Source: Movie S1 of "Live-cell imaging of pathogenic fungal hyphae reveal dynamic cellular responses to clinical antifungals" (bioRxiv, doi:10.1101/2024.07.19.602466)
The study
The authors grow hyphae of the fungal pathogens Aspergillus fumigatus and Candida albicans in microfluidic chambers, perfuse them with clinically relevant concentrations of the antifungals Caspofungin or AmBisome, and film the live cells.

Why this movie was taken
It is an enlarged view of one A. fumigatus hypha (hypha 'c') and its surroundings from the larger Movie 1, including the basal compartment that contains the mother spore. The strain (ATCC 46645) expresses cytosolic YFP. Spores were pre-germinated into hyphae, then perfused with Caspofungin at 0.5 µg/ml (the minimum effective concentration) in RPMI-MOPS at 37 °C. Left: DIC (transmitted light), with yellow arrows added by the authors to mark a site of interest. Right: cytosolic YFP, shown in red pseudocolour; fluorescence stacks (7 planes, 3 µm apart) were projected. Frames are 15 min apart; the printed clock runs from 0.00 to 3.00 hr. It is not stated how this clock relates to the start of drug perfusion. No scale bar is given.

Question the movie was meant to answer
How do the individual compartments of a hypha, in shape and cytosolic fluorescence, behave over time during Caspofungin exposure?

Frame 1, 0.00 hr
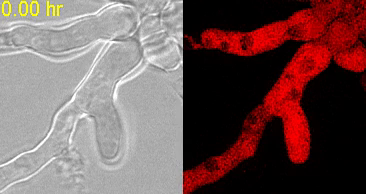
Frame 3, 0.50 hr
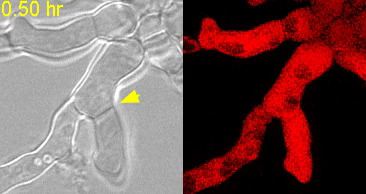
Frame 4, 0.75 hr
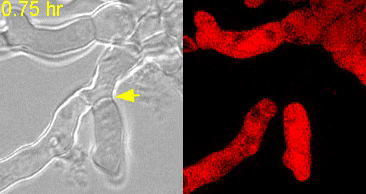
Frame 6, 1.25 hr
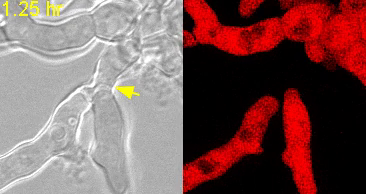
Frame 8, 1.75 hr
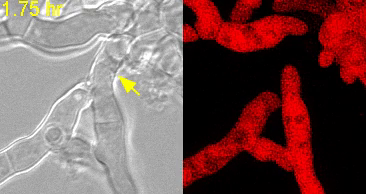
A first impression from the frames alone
The recovering hypha's new branch emerges where it earlier spilled cytoplasm. Seen: granular debris lies against this flank from the first frame. A small protrusion appears beside it by 1.25 hr and becomes a long branch. The companion film places the earlier partial lysis here. Inference: the resealed breach may become a polarity site, because repair brings membrane, secretion and wall synthases to it. Alternatively, the breach may have opened at an incipient branch site. Either would link rupture to branch initiation, and the notes treat the branch only as a sign of recovery.

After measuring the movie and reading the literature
A new branch grows through an old burst
In one drug-treated fungal filament, a side branch grew out through the hole where the same compartment had burst about two hours earlier; whether a branch was already starting there when it burst, or the repaired hole started the branch, is not settled.

What is missing first: no polarity marker, only 15-min frames, and no control run of the wall-shape measurement on other bends. The one independent check of shape came out neutral to negative. The claim rests on 1 event.

Under Caspofungin the growing ends of Aspergillus hyphae burst, and some burst compartments refill and grow again. The first reader noticed that the recovering compartment's new side branch appears where it had spilled cytoplasm. I asked whether the places coincide and which came first.

The zoomed film begins at 04:15 of the companion film. There the compartment is intact at 03:30; at 03:45 its side wall is broken, granular material lies outside, and YFP has fallen from 148 to 89 while the neighbour is unchanged. YFP is back at 152 by 05:15. In the zoomed film the wall's bright DIC edge is interrupted over a short stretch. From 05:30 fluorescence pushes out there, and the branch base, about 2 µm wide, overlaps it. Midpoints differ by 0.3-0.4 µm in the three frames up to first outgrowth, but by about 1 µm in the earliest three, where registration is weaker. So the observation holds: the branch leaves through or at the edge of the breach, about two hours later.

Cause is not shown. Before the burst the wall corner sharpened: protrusion rose from 4.1-4.7 to 6.0 px and the angle from 24-28 to 40 degrees. This suggests a branch starting there. But fluorescence width grew by about one pixel both at the corner and further along the hypha, so general swelling may explain part of it. Elsewhere on the same hypha a bud appears at 06:45 and has ruptured by 07:15, showing that initials can burst; that one did not regrow by 08:00. Thus 1 of 2 side-wall ruptures regrew at the site. Three of 4 branches on this stretch up to 05:45 needed no visible breach. At tips, 3 of 5 bursts in S2 and S3 regrew at the burst end.

My preferred account, at about 0.45, is a nascent branch that burst, resealed and resumed. A wound that sets the branch site (0.25) and a bend that favours both (0.2) remain open.

The preprint and published version list this hypha's lysis, recovery and branching, but in the passages read do not place the branch at the breach. Trichoderma injury work describes regrowth from the cell next to the broken one. What is left as new is one co-location. The test is faster imaging with a polarity marker, scoring many side-wall breaches against branch positions.

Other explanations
1) The resealed breach itself set the polarity site (wound-directed branching). For: overlap within 1 µm; the delay allows repair then outgrowth. Against: 3 of 4 branches on this stretch of hypha c up to 05:45 arise with no visible earlier breach, which shows a breach is not needed but does not exclude it here; the second breach did not regrow in 45 min. About 0.25.
2) Bend geometry favours both bursting and branching without a causal link. For: the bend was already there at 01:45 (about 25 degrees), and swelling was general. Other bends were not scored, so this is untested. About 0.2.
3) Coincidence. With about 55 px of compartment on two sides, a branch midpoint within about 2.6 px of the breach by chance is roughly 5% (my estimate, one event, using the better-registered frames; more if the 1 µm offset of frames 1-3 is used). About 0.07.
4) Projection or drift artefact. DIC shows a wall gap, not only debris, and the overlap survives registration in frames 4-6. About 0.03.

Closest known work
Nearest: PMC12884456 (opened, passages), the published source. Same: this hypha, its lysis, recovery and branching, and tips that burst and resume. New here: only that the recovered compartment's branch leaves through the side-wall breach, 1 event.
PMC3334906 (opened, passages): echinocandin tip lysis in A. fumigatus, debris marking the place; intact but not lysed cells recovered rapidly after drug removal. Differs: tips, no branch from a breach in the passages read.
PMC11069582 (opened, passages): Caspofungin causes repeated tip lysis and more lateral branching; no breach-branch co-location in passages read.
PMC6291166 (opened, passages): after cutting Trichoderma, new hyphae arise from the cell adjacent to the broken one. Differs: here the ruptured compartment itself survives and branches at its side wall.
PMC6078979 (opened, passages): azole-induced wall patches rupture membrane and compartments die; different drug and outcome.
PMC5261818 (search abstract only): neutrophil contact induces new branch tips.
Moreno-Velasquez 2017 (source ref 6): not found in the searches, not opened; an important gap.

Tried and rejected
YFP width profiles did not single out the corner; this counts against a local bulge. A fixed halo threshold of 165 missed the gap; a threshold relative to intact wall found it, so the gap edges depend on that choice. The debris roughness map was too broad to locate the breach. The first scale-bar search hit the panel edge and was redone. A search for other side-wall ruptures in Movie 1 and S2 gave one more; the dense colony centre could not be scored. Not run: the chord measure on other bends or before other branches. C. albicans movies were not opened.

